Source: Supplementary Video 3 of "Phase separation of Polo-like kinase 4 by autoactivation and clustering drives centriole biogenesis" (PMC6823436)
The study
The authors ask how Plk4, a kinase that controls centriole duplication, changes its localization around a centriole. They express Plk4 variants in human cells and examine them by live imaging, electron microscopy and biochemistry.

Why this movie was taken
It is a fluorescence recovery after photobleaching (FRAP) experiment. Living U2OS cells stably express EGFP-Plk4 CP, a mutant with four residues of the cryptic polo-box replaced by acidic ones (S698E, S700E, T704E, T707D) to mimic phosphorylation. Green is EGFP-Plk4 CP. Three labelled panels, left to right: untreated; 6% 1,6-hexanediol (a disruptor of weak hydrophobic interactions, 5 min); 500 µM (0.01%) α-lipoamide (another small-molecule disruptor, 10 min). The green signal is bleached with a laser and then followed. Airyscan images, every 500 ms over 150 s according to the methods; no clock is visible in the frames supplied, and the exact bleach time in the file is not stated. Scale bar 1 µm.

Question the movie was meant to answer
How does the EGFP-Plk4 CP signal behave after photobleaching, and does this differ between untreated and treated cells?

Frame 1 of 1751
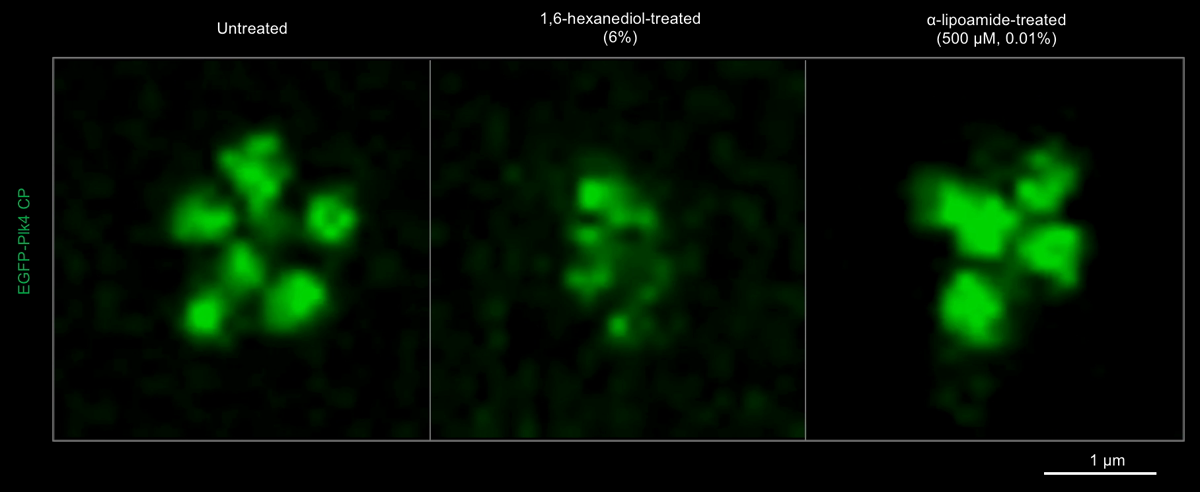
Plk4 is the kinase that starts centriole duplication. In other work, scaffolds such as Cep152 and Cep192 recruit it through its cryptic polo-box to a ring around the mother centriole, and it then concentrates into one dot where the daughter forms. The CP mutant carries acidic residues that imitate phosphorylation in this domain, probably favouring self-association. Bleaching destroys the EGFP fluorescence but should leave the protein in place, so any recovery would report unbleached Plk4 exchanging in, while persistent darkness would suggest tightly held molecules. The two compounds test whether weak interactions hold the assemblies together.

The Plk4 assemblies still fluoresce in all three cells, consistent with a state before bleaching. In the untreated cell, Plk4 CP is concentrated in about six bodies, mostly 0.4–0.6 µm across, with little signal between them; one is a ring with a dim centre, possibly encircling a centriole, though no centriole marker is shown. In the hexanediol-treated cell, the protein sits in smaller, fainter, patchy foci, as expected if weak hydrophobic contacts support the assembly. In the lipoamide-treated cell it remains in large, bright clumps. These are different cells with no pre-treatment images, so differing expression could also explain the contrast. Mobility cannot yet be judged.

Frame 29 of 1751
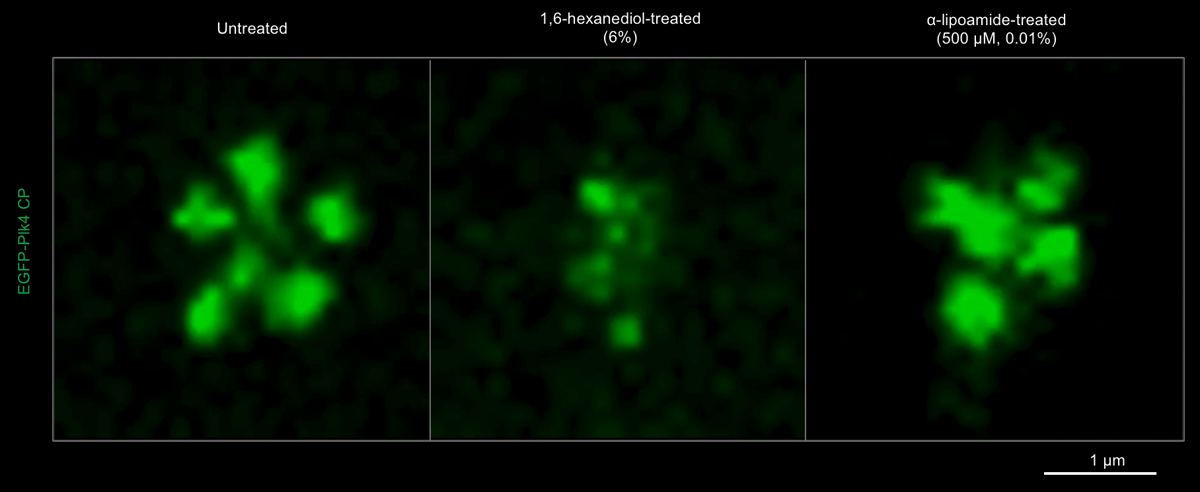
The Plk4 assemblies have not been visibly bleached: the bodies in all three cells keep their places and roughly their brightness, so this is still the baseline against which any loss will be judged. In the untreated cell the same six or so bodies persist with only small changes of outline, and in the lipoamide-treated cell the large clumps also hold together. Plk4 CP therefore stays in discrete assemblies, but stable position says nothing about whether individual molecules exchange.

In the hexanediol-treated cell, the strongest focus and the lowest one remain, while the weaker patches between them look rearranged. Loosened assemblies might shift like this, but with so little signal, noise or slight focus drift could do the same. The ring in the untreated cell now looks like a filled spot, which weakens my suggestion that it encircled a centriole; its dim centre may have been noise or a tilted view.

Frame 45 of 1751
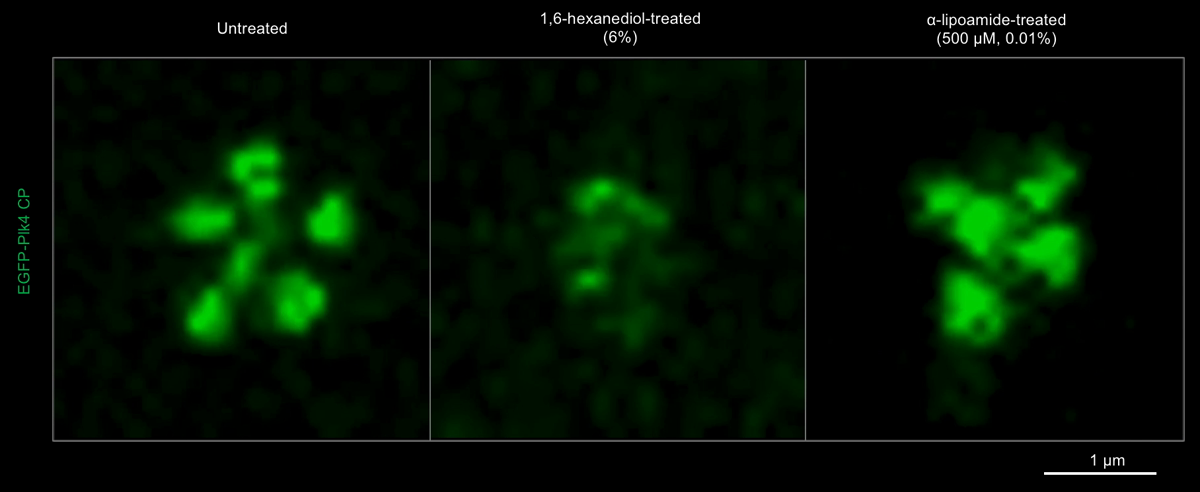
The Plk4 assemblies are still unbleached, and in the untreated and lipoamide-treated cells they keep their positions and nearly all their brightness, so exchange still cannot be judged.

In the untreated cell, the dim centre that seems to return in the right-hand body tells us nothing new about Plk4: the image shown here is the opening one repeated, down to its background noise. Only the last image is new. In it the right-hand body is filled, the uppermost body is notched and the lower-right one mottled. Since no hollow survives from one independent image to the next, noise and Airyscan processing remain likelier than a Plk4 ring around a centriole.

In the hexanediol-treated cell, the lowest focus has faded into haze and the remaining Plk4 forms an uneven patch roughly a fifth dimmer than in the opening image, while the other two cells lose only a few per cent. Weakly held protein might disperse like this, but focus drift or bleaching by the imaging light could produce the same change.

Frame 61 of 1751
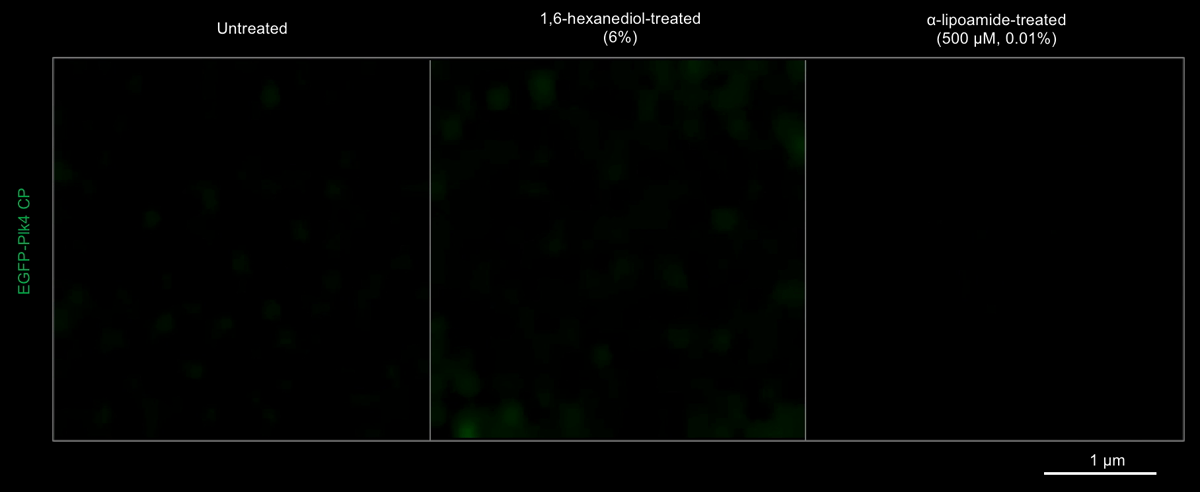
The laser has now destroyed the EGFP fluorescence of Plk4 CP in all three cells. The untreated bodies, the hexanediol-treated patches and the lipoamide-treated clumps hold their shape and then vanish together in one abrupt step. Dispersal would probably have left haze and differed between treatments, so the kinase assemblies are probably still in place but dark. This is the zero point for recovery: any signal returning to the same sites should mainly report unbleached Plk4 CP entering, since bleached EGFP rarely recovers.

Only faint specks remain, none outlining the former assemblies. In the untreated cell the weak haze around the cluster has gone too, so the mobile protein nearby was bleached along with the bodies. In the hexanediol-treated cell the specks are strongest toward the edges, perhaps unbleached Plk4 CP around the bleached spot, though noise in a weak signal could look the same.

One image is held over many movie frames before the bleach, so frame number is only a rough guide to time.

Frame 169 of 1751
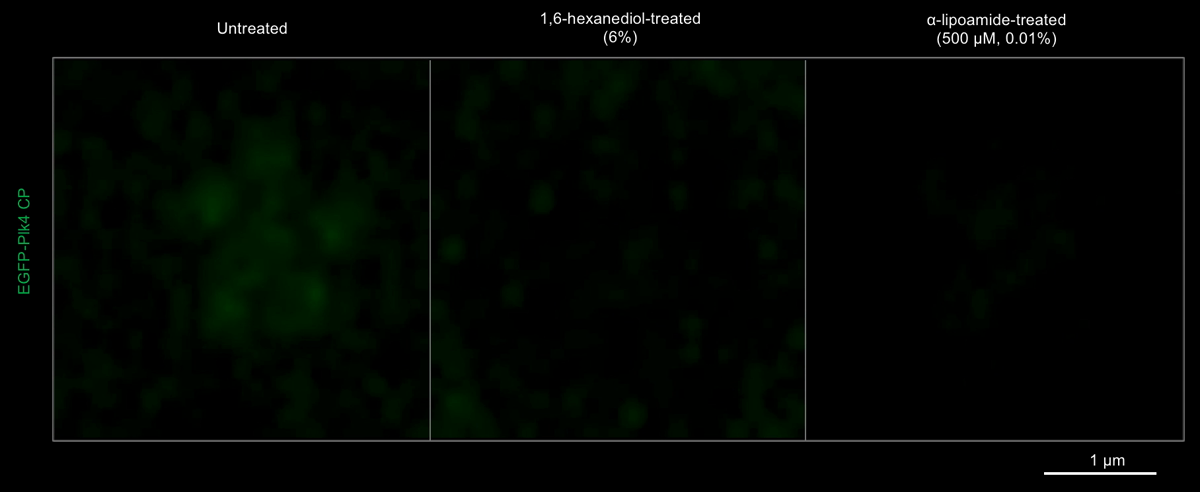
Unbleached Plk4 CP is now entering the darkened assemblies in the untreated cell. The faint haze around the cluster comes back first, nearly to its earlier level within about five images, as expected of a mobile cytoplasmic pool flowing into the bleached zone. The bodies follow more slowly: a patchy haze over the cluster sharpens into about five or six bodies in roughly their former arrangement, regaining about a fifth of their displayed brightness. This supports my view that the bleached assemblies stayed in place, with mobile kinase binding at sites vacated by bleached molecules; new synthesis should be too slow.

In the lipoamide-treated cell, faint, uneven signal returns where the clumps were, but only about 2% of the start, suggesting slower exchange or less available Plk4 CP. The hexanediol-treated cell shows no reforming focus, and a return of one fifth would stand well clear of its noise. Its surroundings do not refill either: averaged over images, a round dark zone persists inside a brighter margin, so the edge signal is probably unbleached material that is not moving in. Loss of a mobile pool could therefore explain the darkness as well as tighter binding.

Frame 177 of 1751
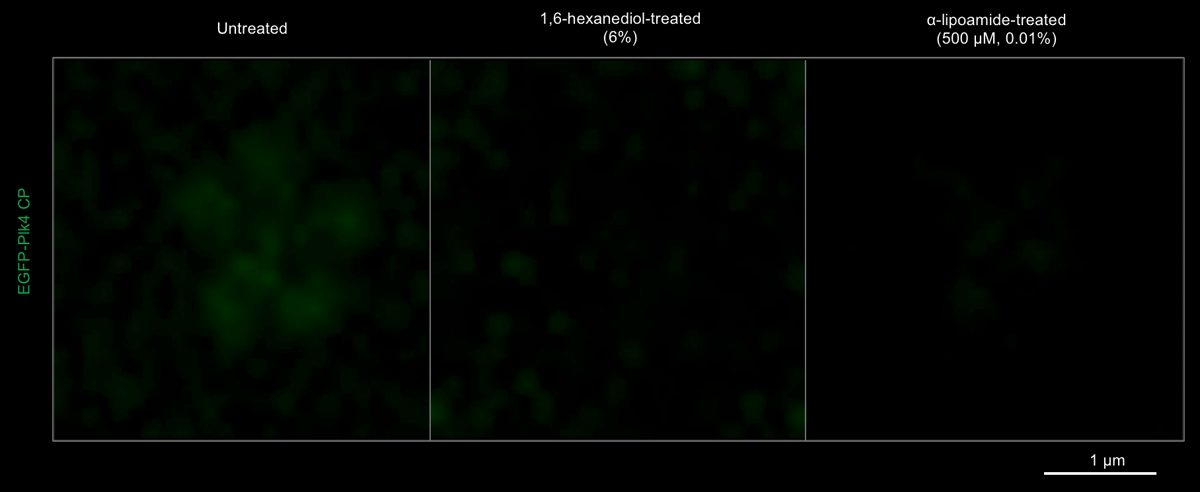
Recovery in the untreated cell has not measurably advanced. Only about one new image separates these frames, too little to measure exchange. Plk4 CP still glows faintly at five or six sites in roughly the original arrangement. The right-hand and lower bodies stay put, a central spot looks more distinct and the uppermost body dimmer, but changes this small in a single step are probably noise rather than kinase moving between bodies. That the sites persist from one noisy image to the next supports real re-entry of unbleached protein into assemblies that stayed in place.

In the lipoamide-treated cell, weak signal again falls within the area of the former clumps, now as about three faint spots. The overall location repeats although the detail does not, so a little Plk4 CP is probably returning there too. In the hexanediol-treated cell, the specks have reshuffled with no lasting focus; a return as large as the untreated one would be visible by now, so little or nothing has come back.

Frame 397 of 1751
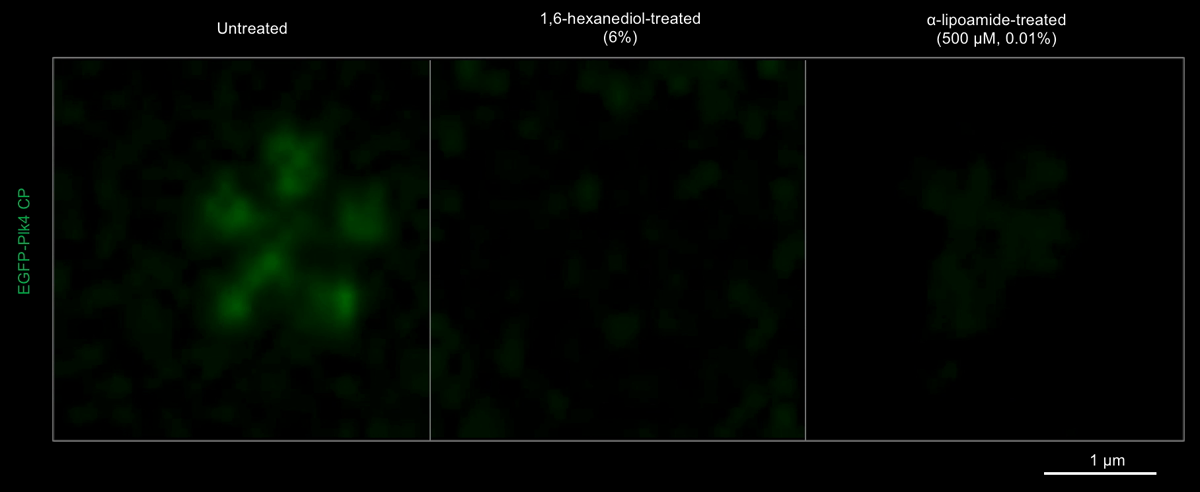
Unbleached Plk4 CP keeps entering the untreated assemblies, which double their recovered signal from about 20% to 40% of the displayed start. Enough has accumulated to separate them clearly: five outer bodies and an elongated central one brighten gradually while the gaps between them stay dark. The bodies gain signal roughly together, as expected if each draws on the same mobile cytoplasmic pool. The earlier haze was therefore probably these same bodies, poorly resolved at low signal. The whole set also shifts by about 0.2–0.3 µm with its arrangement kept, so cell or stage drift, not reassembly elsewhere, explains the new position. Their bright spots change from image to image, with no steady rim-to-centre filling, so the frames do not show whether entry or internal mixing limits recovery.

In the lipoamide-treated cell, Plk4 CP is also returning, but slowly: the few faint spots have become a continuous, dim patch with the branched outline of the former clumps, at about 6% of their start. This strengthens the case for real exchange there, with a slower or smaller mobile fraction, although a depleted pool could also explain it. The hexanediol-treated cell still forms no lasting focus; a 40% return would be plain, so its failure to recover is real.

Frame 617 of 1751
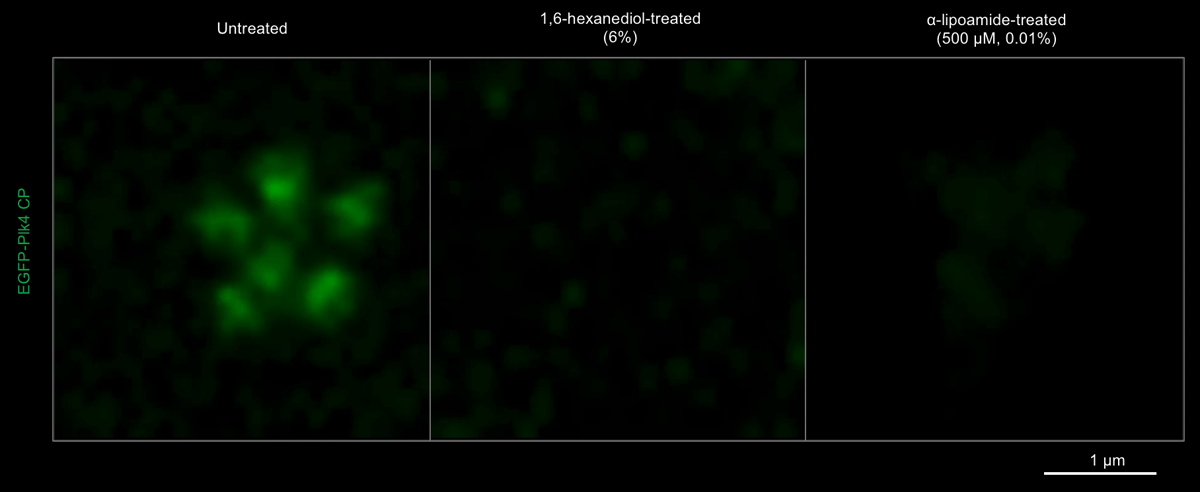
Unbleached Plk4 CP continues to enter the untreated assemblies at a brisk though slightly slower pace: the cluster rises from about 40% to 55% of its displayed starting signal, with all six bodies brighter. Exchange may be slowing as vacated sites fill, though the bodies remain dimmer than before bleaching, so many molecules have probably not yet been replaced. The central body alternately joins and separates from its lower neighbour and now looks compact, so its elongated shape in my last note was probably blur between two bodies. All six stay separate despite lying within about half a micrometre of each other. Mobile kinase can therefore renew each body without them visibly merging, and something may anchor them.

In the lipoamide-treated cell, Plk4 CP keeps the clumps' outline and brightens slowly, from about 6% to 8% of its start, so exchange is slow rather than absent; a small mobile fraction or a depleted pool remains possible. The hexanediol-treated cell still shows no lasting focus.

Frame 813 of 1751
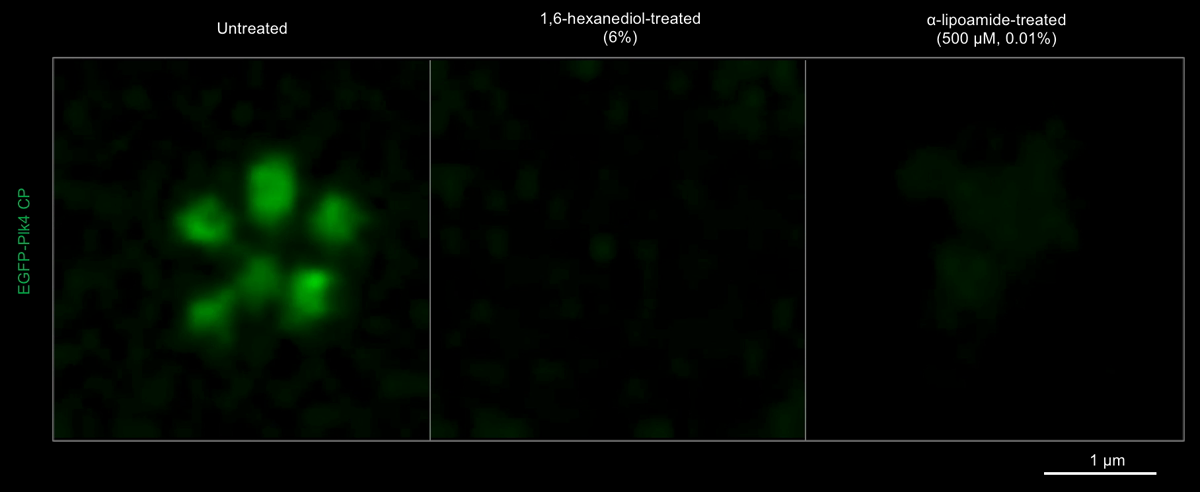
Unbleached Plk4 CP is still replacing bleached molecules in the untreated assemblies, so exchange has slowed but not stopped: the cluster reaches roughly two thirds of its displayed starting signal. All five outer bodies gain, by about a quarter to two fifths at their peaks, while the central body barely brightens. Recovery is therefore shared by the outer bodies with one laggard. The central body may hold fewer binding sites or keep old molecules more tightly, but a different depth in the focal plane could also explain it. Mottling within each body still changes from image to image and does not reveal a route of entry. The cluster finally shifts about 0.1 µm with its arrangement largely kept, fitting either anchored bodies or simple cell or stage drift.

In the lipoamide-treated cell, the clumps also keep gaining, slowly, to about 10% of their start, which fits slow exchange or a small mobile fraction. The hexanediol-treated cell still forms no lasting focus, despite ample time for the untreated bodies to recover substantially.

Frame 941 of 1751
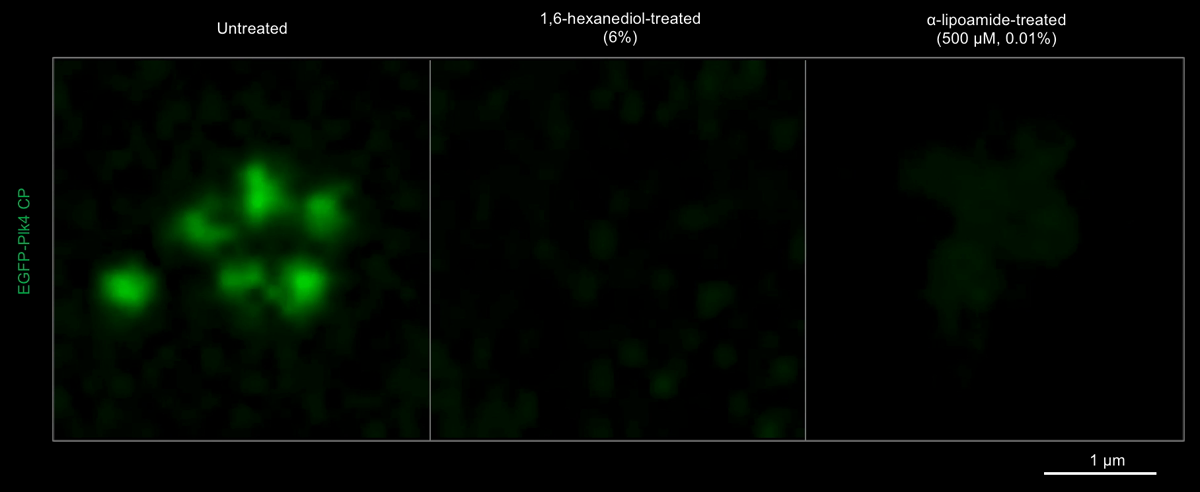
One Plk4 assembly is leaving the untreated cluster as an intact body. The lower-left body stays near its neighbours at first, then moves steadily outward by about 0.75 µm, while the other five largely keep their arrangement and shift only about 0.1 µm. Drift of the cell or stage cannot explain such separate motion. I suggested that something may anchor the bodies; this one is not permanently fixed to the others, although it may have been released from a tether. The run takes several seconds, roughly 0.1 µm per second, slow for a free motor run as known from other work; confined diffusion, cytoplasmic flow or hindered microtubule transport could carry it.

The departing body stays compact and carries its Plk4 CP along, so its internal contacts probably outlast its link to the cluster. It also grows brighter by about a quarter and looks rounder, from continued exchange or from moving into better focus. The uppermost and lower-right bodies rise a little as well, so recovery has not ended. The lipoamide-treated clumps stay dim, at about 11% of their start, and the hexanediol-treated cell still forms no lasting focus.

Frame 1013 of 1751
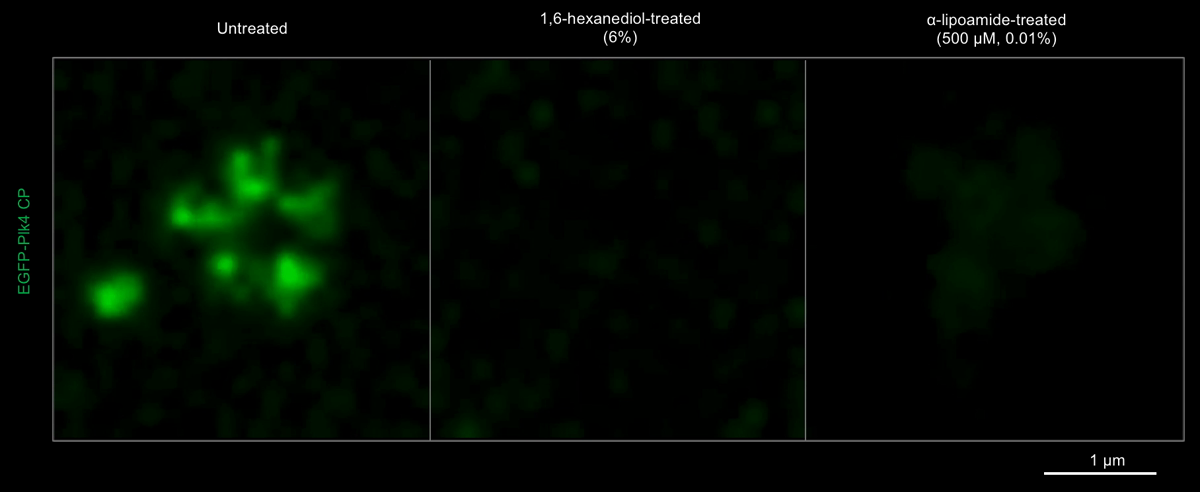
The departed Plk4 body has largely stopped moving away from the untreated cluster. It makes one more small outward step of about 0.15 µm, then hovers, about 1 µm from its nearest neighbour. A long, steady run would have favoured transport along a microtubule. This stall fits confined diffusion, a slack tether or a pause in transport, and does not settle which. The body stays compact and brightens by about a tenth, so it can hold, and probably take up, Plk4 CP without touching the others. That fits supply from the cytoplasm rather than from neighbouring bodies.

The other five bodies shift together by about 0.1 µm, probably through cell or stage drift, and still neither merge nor scatter. Their lobes and notches change from image to image, so I would not read them as splitting. Summed over the field, the untreated signal still creeps upward, to roughly three quarters of its displayed start, so net replacement has slowed without stopping.

The lipoamide-treated clumps remain dim but reach about 12%, and the hexanediol-treated cell still shows no lasting focus.

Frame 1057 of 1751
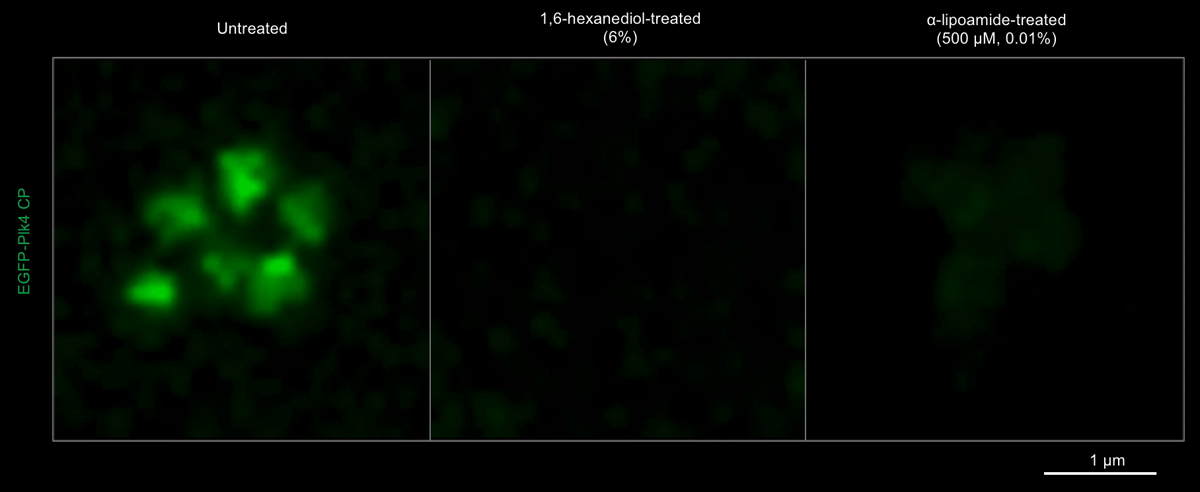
The untreated cell's detached Plk4 body has turned back toward the cluster. It hovers at first, then moves inward by about 0.3 µm, cutting the gap to its nearest neighbour from about 1 µm to roughly 0.65 µm. The other five drift slightly the opposite way, so cell or stage drift cannot explain the return. My description of this body as leaving was therefore premature: it makes an excursion and has now partly reversed it. Reversal argues against sustained one-way transport and fits confined diffusion or an elastic tether, although microtubule motors can also switch direction.

The body stays compact and bright throughout, so the movement does not visibly strip away its Plk4 CP. The other five remain separate. The uppermost one brightens by about a tenth and the rest stay within the flicker, so net exchange is slow but continues. The lipoamide-treated clumps remain dim, and the hexanediol-treated cell shows no lasting focus.

